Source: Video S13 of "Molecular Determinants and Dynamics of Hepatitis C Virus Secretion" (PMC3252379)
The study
The authors combine RNA interference against host membrane-trafficking genes with live imaging of the hepatitis C virus (HCV) core protein in Huh-7.5 human hepatoma cells, to study how the virus leaves the cell.

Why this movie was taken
Most of the live imaging used cells electroporated with viral RNA; this movie is from cells infected with virus instead. The virus carries a small tetracysteine tag in core (TC-core), made visible with the biarsenical dye ReAsH (red). Cells were transfected 24 h after infection with ApoE-GFP (green), a GFP fusion of the host apolipoprotein E, then stained with ReAsH and imaged 72 h after infection. No drug or siRNA treatment is mentioned. It is a single small cropped red/green view (68 by 36 pixels) from a spinning disk confocal with a 100x objective. Red and green exposures (200 ms each) alternated, with a pair every 2 s. No clock or scale bar is visible in the frames supplied, and the total duration and pixel size are not stated.

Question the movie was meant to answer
How do the red core signal and the green ApoE-GFP signal behave over time in an infected cell, and how do their positions relate to each other?

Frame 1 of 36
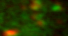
This is a small patch of an infected hepatoma cell in which viral core protein and a host lipoprotein component share the cytoplasm. In other work, HCV core gathers on lipid droplets, is packaged with viral RNA at adjacent ER membranes and buds into the ER lumen. The particles associate with ApoE, which hepatocytes normally secrete on lipoproteins, but whether they leave with lipoproteins or by a separate trans-Golgi and endosome route is debated (PMC4984645). The movie asks whether core and ApoE travel together, as expected if virus is exported in ApoE-bearing carriers.

At this moment the two proteins lie close at several places. TC-core is most concentrated in one large body near the crop's edge, probably core on a lipid droplet, though no droplet marker confirms this. ApoE-GFP borders that body almost as strongly as it labels the mixed structure, but the intense core signal hides it. A compact ApoE-GFP spot across the field carries little core apart from a faint fringe, so it may be a lipoprotein carrier without virus. Between them, one larger structure contains both proteins, and two weaker core spots near it have ApoE-GFP beside them. Diffuse ApoE-GFP elsewhere probably reflects ER and unresolved vesicles, perhaps with some cleaved GFP, to which this fusion is reported to be prone (PMC10411793). Overlap at this resolution cannot prove a shared carrier; sustained joint movement would be stronger evidence, and a single frame cannot show it.

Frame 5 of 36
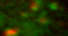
Some core is moving through the cytoplasm in this cell, while the largest store stays put. Over these 8 s or so, the big core body barely moves, which supports a static depot. A faint core spot near the centre appears to set off in the last two intervals, moving several pixels per 2 s toward the depot's side of the field with ApoE-GFP beside it. That would suit a vesicle carried along a microtubule, but the spot is dim enough that its identity between frames is uncertain. The delay between the two exposures could also add to its core–ApoE offset.

The neighbouring core spot holds still, then shifts the other way, again flanked by ApoE-GFP. In the larger mixed structure, ApoE-GFP condenses at one edge while core stays on the other side, so it may be separate compartments touching rather than one carrier. The ApoE-rich spot creeps and elongates with its faint core fringe still attached, making pure chance overlap less likely.

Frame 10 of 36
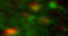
The faint core spot near the centre does not keep travelling. Over these 10 s it shuttles back and forth, by almost two spot-widths in its longest 2 s step, and ends close to where it began, so the earlier suggestion of a one-way microtubule run is now weaker. Such movement is too lively for a tethered carrier. It suits motor transport that keeps reversing, or different dim spots passing through.

ApoE-GFP still stays close to it. The two signals merge once, then separate, and by the end a brighter ApoE patch lies about one spot-width from the core. ApoE keeps to the same side whichever way the core spot shifts, so exposure delay alone is a poor explanation. These could be neighbouring compartments or parts of one larger membrane. However, ApoE is displaced to that same side in the depot and the mixed structure too, so a small fixed misalignment of the two channels may add to the gap, and the true overlap may be closer than it looks.

The other core spot drifts slightly further the way it had set off, with ApoE on its flank in most frames. The mixed structure holds its place with ApoE overlapping core, and the depot stays put. The ApoE-rich spot has rounded up, and its core fringe is now barely visible.

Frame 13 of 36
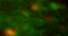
Core in this patch keeps ApoE beside it at two moving spots over about 6 s, though neither pairing is constant. The dim core spot near the centre shifts slightly further from the mixed structure, and its neighbouring ApoE-GFP closes in until the two partly overlap, with ApoE still on the same side. That favours linked or shared membranes that move together only loosely, though ApoE fades and returns on the way, so a chance meeting remains possible.

The other core spot moves a little further in its earlier direction. Its ApoE stays on the usual flank at first but lies farther out, while a second ApoE patch appears briefly on the opposite side. In the last 2 s the flank patch fades and leaves core nearly alone. One such frame cannot separate a real loss of ApoE from a dim patch slipping out of focus.

The core fringe on the ApoE-rich spot is visible again, so its fading earlier was not a lasting loss. The mixed structure keeps both proteins in place. The depot stays put but shows a clearer side lobe of core, perhaps a neighbouring deposit; nothing has detached.

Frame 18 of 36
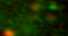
The second core spot regains ApoE-GFP within 2 s, on the same flank as before, and keeps it through the rest of the 10 s while drifting slightly onward. The one-frame gap was therefore probably a dim or out-of-focus moment. A shared compartment, or linked neighbours that ApoE labels unevenly, fits better than ApoE vesicles merely passing by.

The dim central core spot may have made a fast run: after a nearly still first interval, it is gone from its place and a similar spot sits about two and a half spot-widths nearer the second one, where it then slows and turns back slightly. A jump then a pause suits motor transport, but a fainter core spot with ApoE-GFP beside it already lay near the arrival site, so two objects trading focus is equally plausible. ApoE again flanks the core on its usual side.

The ApoE-rich spot brightens and rounds up as its core fringe swings from one flank to another, suggesting a loose attachment or a nearby, independent core particle. The depot loses its side lobe, with no visible departing fragment. The mixed structure stays in place.

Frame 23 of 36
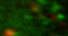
The second core spot moves on by about one spot-width over these 10 s, with small backward steps, along the direction it has followed from the start. It has now travelled about three spot-widths in 44 s while the depot and mixed structure have hardly moved, so the cell itself is not drifting. Until 42 s an ApoE-GFP patch stays on the same outer flank in nearly every frame, which is the best evidence so far that core and ApoE move together. The pace is slow, so a motor, a dragged membrane or a larger organelle creeping along would all fit.

In the last 2 s a compact, bright ApoE spot appears about one spot-width from that core. It outshines the flank patch roughly fourfold, so an ApoE vesicle arriving or entering focus is likelier than the flank compartment separating. The original ApoE-rich spot broadens and dims yet remains, so it did not simply relocate; a fragment leaving it is possible but unseen. Core signal has faded by about a third across the field since the start, as expected from dye bleaching, so a small core load on the new spot could be missed.

The dim central core spot stays nearly in place for about 4 s, jumps about one spot-width toward the second, pauses and advances a little more, which suits intermittent microtubule transport if it is one object. ApoE overlaps it at the end, while another patch stays behind. The depot and mixed structure hold position.

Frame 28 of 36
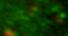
The core spot near the centre gives up its advance: after a small step back, it disappears and a similar spot sits about 11 pixels away on the depot's side 2 s later, with nothing left at the old place. It then lingers and shifts toward the mixed structure. This weakens my case for directed transport. A motor-driven reversal is possible, but faint core near the arrival site just before the jump keeps two objects trading focus plausible. ApoE-GFP stays close but switches flanks by the end, arguing against a rigidly shared carrier.

A separate dim core spot approaches the second one over about 6 s, gaining ApoE overlap as it comes. Their signals join into one elongated body, then partly separate again, so close contact or tethering is likelier than fusion. The bright ApoE spot stays beside them, essentially core-free, probably a lipoprotein-carrying compartment without detectable core. The depot and mixed structure hold their places.

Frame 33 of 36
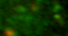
The bright, apparently core-free ApoE compartment now meets core. It stays beside the joined core spots for about 8 s, then shifts just over one spot-width onto their near end in the last 2 s, dimmer and overlapping core. The core pair hardly moves, so ApoE probably came to core by a short transport step or a tether pulling it in. A different vesicle entering focus is possible, and one frame of contact cannot show merging.

The central core spot slips past the mixed structure and continues in steps, fastest about 4 to 2 s before the end, finishing nearly two spot-widths away. These smaller, successive steps are easier to trace than its earlier jumps and partly restore the case for motor-driven transport. An ApoE patch lies on the same side of it at the start, along the way and on arrival, with one faint frame between. Weaker ApoE patches lay near the route already, but the strong one at the end appears only as the core arrives. Core therefore probably carried ApoE along, as expected of a shared carrier or linked compartments, although both signals are dim. The depot and mixed structure remain anchored.

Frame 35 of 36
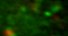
The ApoE compartment passes the core spots and runs on without them. Its bright ApoE-GFP spot moves a little over one spot-width in 2 s, then a little under one, toward the mixed structure, while the core pair barely shifts. The step that brought it onto core was just as long and had the same general heading, so the encounter now looks like a crossing within one continuing run, and a tether pulling ApoE onto core looks unlikely. Motor-driven transport is likely, and at several times the pace of the second core spot's slow drift this is the clearest run in the movie so far. The spot's dimming at the crossing and its rebrightening afterwards probably reflect a change in focus, which also means the two may have passed at different depths.

The core pair resolves into two dim spots that now lie farther apart, which supports contact rather than fusion. The core spot that travelled past the mixed structure has stopped, and its ApoE stays beside it on the usual flank, so that pairing has lasted beyond the movement. The depot and mixed structure stay in place.

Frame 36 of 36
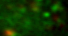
The ApoE compartment nearly stops after its run. Its bright spot creeps only about a third of a spot-width in these 2 s, compared with about a full one in each of the three steps before, and it stays bright and free of detectable core. A short run followed by a pause suits motor transport, but three steps are too few to prove it.

The core pair it left stays put as two spots, with faint ApoE-GFP now between them, on the flank of the second core spot where ApoE lay earlier. The core spot that travelled past the mixed structure remains stalled with its ApoE still close beside it. The mixed structure keeps its overlap. The depot is still fixed, and the ApoE along its flank, there since the start, is easier to see now that core has bleached.

Across the movie, two mobile core spots keep ApoE beside them while they move: the second one through most of its first 42 s, and the central one over roughly its last 16 s. That fits shared or linked export carriers. The gaps, the dim signals and the slight offset between the two proteins leave it short of proof, and the fastest ApoE compartment carries no core that can be seen.

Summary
In other work, HCV core gathers on lipid droplets, is packaged at nearby ER, and leaves in particles associated with ApoE, the host lipoprotein component. In infected cells, core-bearing droplets are largely immotile while small core puncta move on microtubules (PMC3197604). This patch of an infected hepatoma cell shows both kinds of behaviour over about 70 s. The brightest core body, probably a droplet-associated store, stays put with ApoE along one flank. A structure containing both core and ApoE also holds its place. One dimmer core spot drifts steadily about three spot-widths in the first 44 s, with an ApoE patch on the same flank through most of its path. A fainter central spot shuttles, seems to advance at about 38–44 s, appears to jump back by 48 s, then steps past the mixed structure by 64 s with ApoE beside it. Its identity across the jumps is uncertain. The drifting spot and another core spot join at about 46–50 s and resolve again by 66 s. A bright ApoE spot without detectable core appears beside them at 44 s, crosses them at 64 s, runs on until 68 s, then nearly stops. Core signal roughly halves across the field from dye bleaching, so small core loads late in the movie could be missed.

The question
Core and ApoE stay together at some moving spots, but not all. The drifting core spot keeps ApoE on the same flank in nearly every frame to 42 s, far more consistently than expected if the two moved independently. The central spot does the same more loosely, best in its last 16 s (frames 28–36). The mixed structure and the large core store also carry ApoE. By contrast, the fastest mover is ApoE without detectable core (frames 32–35). This supports co-trafficking of a subset of core with ApoE, as others have inferred for infected cells (PMC6468556). It does not prove a shared carrier: signals are dim, ApoE drops out in single frames, and the two proteins are slightly offset. Part of that offset, which has the same direction in most structures, may be a fixed misalignment of the channels. ApoE does not fade at the store as core bleaches, which argues against bleed-through.

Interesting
First, one core spot and its ApoE drift together slowly while the anchored structures stay still, several times slower than the ApoE run. This could be a larger compartment, perhaps an endosome, being pulled along rather than a small vesicle on a motor. I am confident of the joint drift, but the identity is a guess. A late-endosome marker such as CD63 and nocodazole, which slows core puncta in other work (PMC3197604), would test it.

Second, the bright ApoE compartment crosses the core spots in one continuing run and leaves without core. It could be a lipoprotein carrier on a route separate from virus, as has been proposed (PMC4984645). I am confident of the run, but not of physical contact or complete absence of core. Simultaneous two-colour volume imaging with a less bleachable core label would test both.

Third, the mixed structure stays anchored while nearby spots move. It could be an assembly site where ER holding ApoE abuts core on a droplet. The persistence is clear, the identity a guess, and its apparent ApoE skew may be partly channel offset. Droplet and ER markers, correlative electron microscopy and an assembly-defective virus would test this.

